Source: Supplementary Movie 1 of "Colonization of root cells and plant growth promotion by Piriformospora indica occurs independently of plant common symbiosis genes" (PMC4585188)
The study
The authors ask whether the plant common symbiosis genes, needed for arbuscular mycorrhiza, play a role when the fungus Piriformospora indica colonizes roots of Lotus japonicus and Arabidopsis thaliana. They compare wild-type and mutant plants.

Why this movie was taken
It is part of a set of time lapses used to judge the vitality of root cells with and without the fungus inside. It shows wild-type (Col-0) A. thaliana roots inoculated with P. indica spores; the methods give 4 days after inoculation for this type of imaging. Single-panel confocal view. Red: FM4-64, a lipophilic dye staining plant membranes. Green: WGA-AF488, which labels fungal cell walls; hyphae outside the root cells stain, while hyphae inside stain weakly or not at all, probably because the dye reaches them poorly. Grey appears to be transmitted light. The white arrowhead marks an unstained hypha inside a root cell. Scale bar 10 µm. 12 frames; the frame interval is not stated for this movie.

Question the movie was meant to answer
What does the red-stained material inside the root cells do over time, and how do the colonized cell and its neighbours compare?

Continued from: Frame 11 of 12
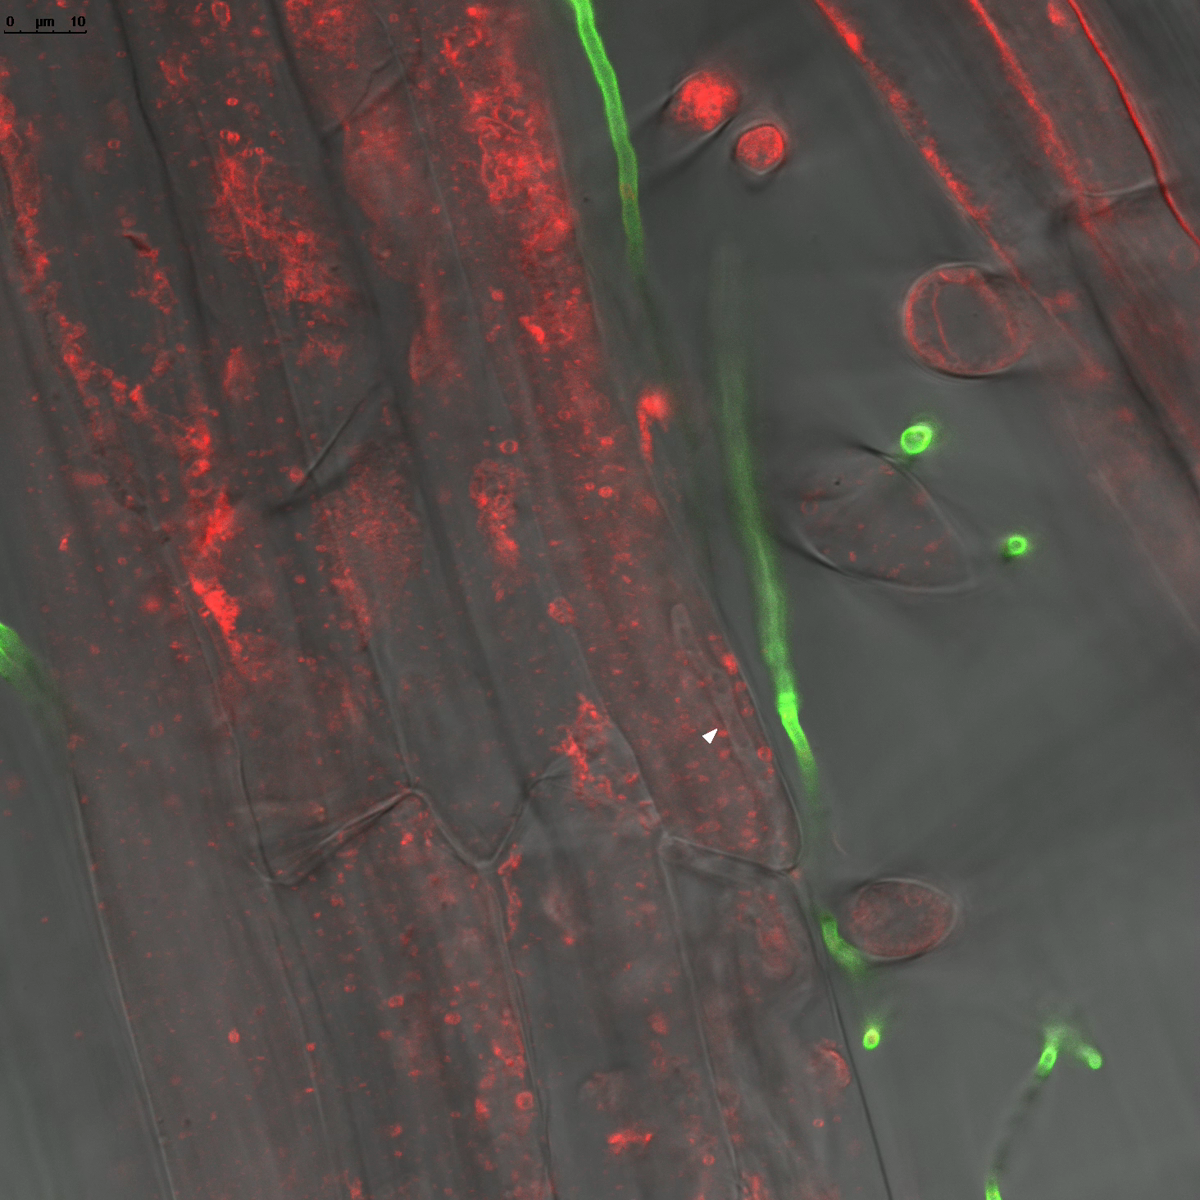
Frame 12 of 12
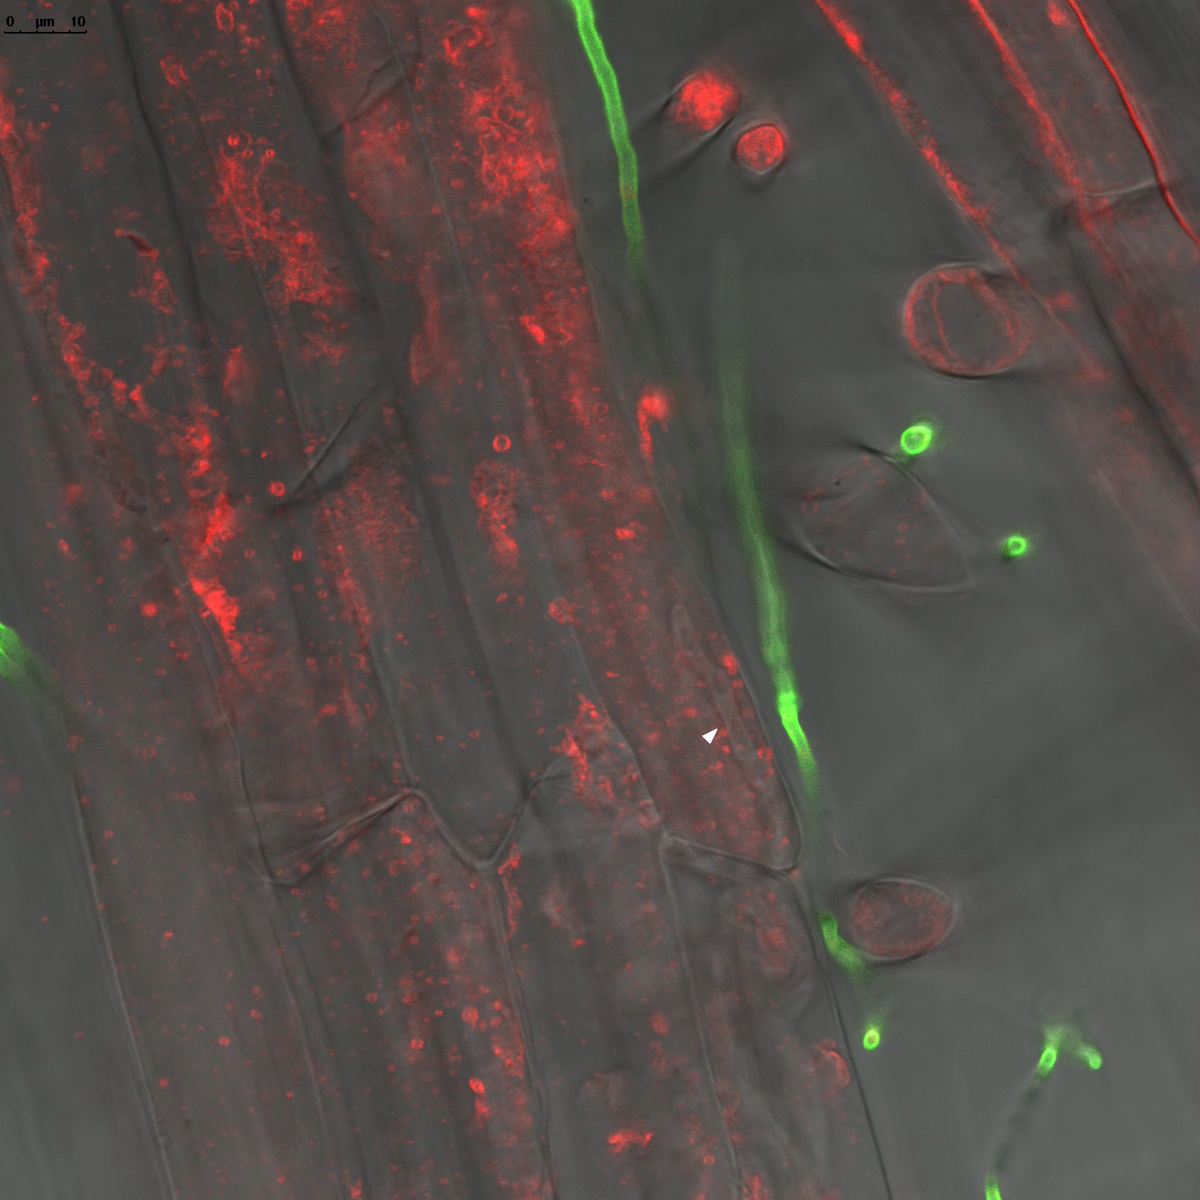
The root cells are still moving small membrane compartments at the end of the movie, and colonized and uncolonized cells behave alike away from the hypha. In uncolonized cells, a sharp FM4-64-outlined ring about 2 µm wide now lies beside an oblique wall, probably a blurred body carried about 3 µm or brought into focus, and smaller rings appear nearby. Below the slanted end wall, a body like the earlier ring lies about 2 µm nearer the side wall, and another bright body appears deeper in the cell. One body against the end wall hardly moves, so even small compartments can pause there.

In the colonized cell, puncta near the tapered end are redistributed and an elongated body appears farther up. The bodies lining the hypha stay put, strengthening the case that they are tethered or wedged.

Across the movie, the colonized cell never shows arrest or membrane collapse. Its cytoplasm more than about 4 µm from the hypha changes pattern completely between frames, as in its neighbours, whereas a probable dying cell in a companion recording of an uncolonized root keeps its debris almost unchanged. The cell therefore probably remains alive with the fungus inside. Without an actin inhibitor or a known frame interval, motor-driven streaming remains an inference.

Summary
Each Arabidopsis root cell holds a thin layer of cytoplasm around a large vacuole. FM4-64 has marked membranes inside it: puncta, rings about 1–2 µm wide (probably small vacuoles or swollen endosomes) and dense patches. The frame interval is unknown, so timing is by frame. In all cells, small compartments rearranged between every pair of frames while dense patches mostly held. Above the slanted end wall of an uncolonized cell, a lengthwise strand about 6 µm long lasted through the whole movie, dimming as the dye bleached. A ring at its end lengthened it in frame 3 and had left by frame 4. Rings were already there before frame 6 and had mostly gone by frame 7. A touching pair in frame 8 was replaced by single rings in frame 9, and rings crowded below the wall in frame 10. The colonized cell rearranged its puncta and rings throughout, while a row of bodies along the hypha stayed put. Actin–myosin streaming, which carries plant organelles at roughly 0.6–3 µm per second in tobacco leaf cells (PMC4591342), probably drives the movement. The hypha, about 32 µm long inside the cell, did not visibly extend.

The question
The FM4-64-stained material behaves as two populations. Small puncta and rings move, appear and disappear between frames, whereas dense patches, folds and the bodies against the hypha keep their places. The colonized cell and its neighbours both show this. More than about 4 µm from the hypha, the fine pattern in the colonized cell is essentially uncorrelated from one frame to the next (correlation 0.03), as low as in mobile neighbouring cytoplasm (about 0.15), whereas dense patches stay near 0.85. Near the tapered end, rings appear in frames 5 and 7 and are gone a frame later, and bodies gather in frame 9 and disperse in frame 10. Companion recordings give a contrast: a probable dying cell in an uncolonized root, and a heavily colonized cell at a later stage, keep their patterns (0.96–0.97 from frame to frame). The movie clearly shows continuing membrane movement in both cell types, with no arrest or collapse, which fits reports that single hyphae in living barley root cells coexist with active endomembranes (PMC3192844). It only partly answers whether the colonized cell is as vital as its neighbours, because speeds are unknown, most bodies cannot be tracked, and the companion recordings were not matched in timing.

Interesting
First, at least seven FM4-64-stained bodies line both flanks of the hypha and stay within about 0.4 µm of their places in all twelve frames, including the brightest (about 2 µm) and a ring nearly 2 µm wide. None of the bright bodies farther than 4 µm from the hypha in that end of the cell held on in this way. They could be tethered at the plant–fungus interface, or wedged against the wall on the outer side. I am confident that they stay, but not why. Actin and endosome markers, plus position-matched uncolonized cells, would test this.

Second, no bright, continuous FM4-64-labelled membrane surrounds the hypha. A faint line follows one flank near its tip in the first four frames and is not resolved later. In barley, failure of intracellular hyphae to bind WGA has been taken to mean that plant membrane encloses them (PMC3192844), so this membrane may be poorly reached by the dye, bleached or out of focus. Confidence is low. A genetically encoded plasma-membrane marker with z-stacks, or electron microscopy, could decide.

Third, a bright body beside the persistent strand in the uncolonized cell can be found in every frame, though blurred in some. It wanders by about 0.5–3.5 µm per frame yet remains within an area about 4 µm across. It may be loosely tethered to the strand or repeatedly returned by local flow. Confidence is moderate that it is one body, low on the cause. Faster imaging with an actin marker, with and without an actin inhibitor, would test it.

